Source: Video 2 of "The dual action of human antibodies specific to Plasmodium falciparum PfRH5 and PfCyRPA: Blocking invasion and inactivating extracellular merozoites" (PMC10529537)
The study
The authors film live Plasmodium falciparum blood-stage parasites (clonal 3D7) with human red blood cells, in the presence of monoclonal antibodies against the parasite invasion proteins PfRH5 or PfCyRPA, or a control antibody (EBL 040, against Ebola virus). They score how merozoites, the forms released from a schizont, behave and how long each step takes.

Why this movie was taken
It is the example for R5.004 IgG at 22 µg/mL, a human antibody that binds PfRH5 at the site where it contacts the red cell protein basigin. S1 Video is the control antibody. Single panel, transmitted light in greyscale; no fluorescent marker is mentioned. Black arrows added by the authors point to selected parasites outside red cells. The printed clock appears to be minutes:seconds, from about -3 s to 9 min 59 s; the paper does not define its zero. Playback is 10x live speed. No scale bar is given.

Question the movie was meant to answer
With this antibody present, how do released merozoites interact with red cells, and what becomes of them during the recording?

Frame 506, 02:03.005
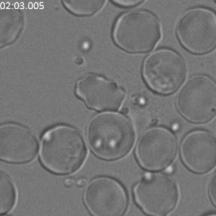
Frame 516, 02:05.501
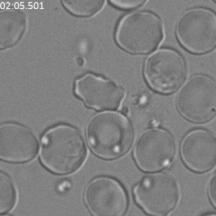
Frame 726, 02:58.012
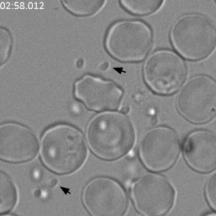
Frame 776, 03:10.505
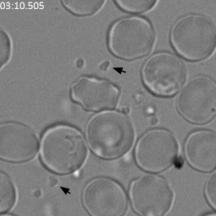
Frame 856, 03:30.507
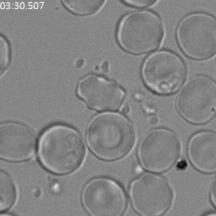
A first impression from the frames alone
Time on the glass does not set when a parasite transforms: a late settler changes first. Seen: the left parasite above the crenated cell is in place by about 1:56 and stays compact until about 3:54. Its neighbour comes into focus only at about 2:53, is already bean-shaped, and puts out a lobe by about 3:13. A parasite near the right-hand neighbour's upper margin, in place from about 1:06, stays round through most of the interval to 4:58. Inference: if glass contact or local light started the change, early settlers should go first. The order instead suggests each merozoite's earlier history matters, for example a red cell contact that engaged or discharged its apical organelles. The notes mention staggering but not this mismatch in order.

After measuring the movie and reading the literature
Landing time does not time parasite shape change
In one film of antibody-blocked malaria parasites, the last of seven to come to rest was the first to change shape, while a neighbour at rest for over two minutes stayed compact, so time lying on the glass did not predict the change in these parasites; whether earlier red cell contact does was not tested.

The tests that would establish cause could not be run: following every merozoite in depth from egress, counting its red cell contacts, and timing its first spin. What follows concerns order only.

When the antibody R5.004 stops merozoites entering red cells, the stranded parasites come to rest and grow arms, as young rings do inside a cell. Does resting on the glass set the timing?

In this movie it did not. The left parasite above the crenated cell is still from about 1:48 and starts to spread at about 4:06. Its neighbour rests at about 2:56, already bean-shaped, and has a lobe by about 3:10-3:15. A third, against a red cell edge from about 1:06-1:28, stays round to roughly 4:32 by eye. Among seven parasites, 15 of 21 pairs are inverted and 6 are not; rho is -0.64 with p 0.12.

Some measurements weaken this. The right parasite's outline becomes smooth again after the first lobe, and a sustained-change detector dates it to frame 1121 against 1226 for the left: same order, smaller gap. Mixing the two criteria could reverse it. Its aspect ratio, rising to 2.2-2.3 by frames 886-1000, favours the earlier date. The detector also moves the pale egress-site parasite earlier.

The late settler was not a newcomer. From 1:48 it tumbled around the left parasite, so both had been exposed to antibody since egress. Coming to rest may be the end of spinning, or part of the change itself; this is inference.

In one other antibody movie, S6, 4 of 6 pairs among four parasites are inverted (p 0.6). The clearest rests from about 107 s and changes at about 431 s; another rests from about 186 s and changes at about 267 s by eye or 326-346 s by outline. In the control movie, eight of eight settled merozoites stay compact to the end, so there glass and light were not enough.

Red cell contact as the cause was not tested per cell. One parasite of seven, at the red cell edge, speaks against it, and the authors state that contact was not required. Their proposal, antibody crosslinking of PfRH5, is also a hypothesis.

The nearest paper is the source itself, which plots each step for individual parasites with wide scatter. Only the inversion between neighbours is left as new. S3 Fig was not opened. A variable timing within each merozoite is my reading, about 65% likely.

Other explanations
(1) Red cell contact history sets onset (first reader's reading): untested per cell. Against it: the one parasite lying against a red cell margin (1 of 7) is among the last to change, and the authors state contact was not required for pseudo-rings with these antibodies. Brief apical engagement or organelle discharge cannot be seen. About 10%. (2) Constant delay from settling: against; ~15 s versus ~135 s in adjacent cells by eye. About 4%; it survives only if the right parasite's first lobe is discounted. (3) Rest on glass slows conversion, or tumbling speeds it: allowed by rho -0.64 but p=0.12, and selection applies, since a cell is scored as late only if it tumbled until then. About 10%. (4) Focus hides an earlier start in the right parasite: plausible; it would strengthen the inversion. (5) The right one's lobe is debris or a passing particle: not excluded at this resolution; its bean shape and later aspect ratio argue against it. (6) Identity swap before frame 446: would not change the order after 446.

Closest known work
Nearest: PMC10529537 (opened): same movie, same conversion, per-parasite scatter plotted, contact-independence stated. Left as new: only that, among neighbours, order of settling and order of change are inverted. PMC4344246 (opened by keyword): blocking PfRh5-basigin virtually stopped echinocytosis and made apical calcium signals rare; no extracellular onset times in the passages returned. PMC12116788 (opened by keyword; abstract from search): merozoite becomes amoeboid within minutes after invasion using factors already present; intracellular. PMC6602525 (opened by keyword): earlier live imaging with PfRH5 antibodies at 4 frames per second; invasion times. PMC8206130 (abstract only): lattice light-sheet of invasion.

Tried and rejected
Dark-spot segmentation of the red-cell-margin parasite merged with the cell edge. First seeds were wrong for two parasites, redone in a check. The solidity-threshold detector returned left 1226, right 1121, lower-left arrowed 761, egress bright 821, egress pale 766, outer lower-left 566 (false, at its first frame), margin none: it disagrees with the visual onset for the left, right and pale ones, and the pale one would move earlier, to first with the arrowed one, which weakens the early-settlers-change-late pattern. Rank tests were not significant (S2 p=0.12, S6 p=0.6). S6: one parasite untracked at frames 676-755, another lost after 1661. Contact counting from egress not possible: merozoites leave focus and cross.

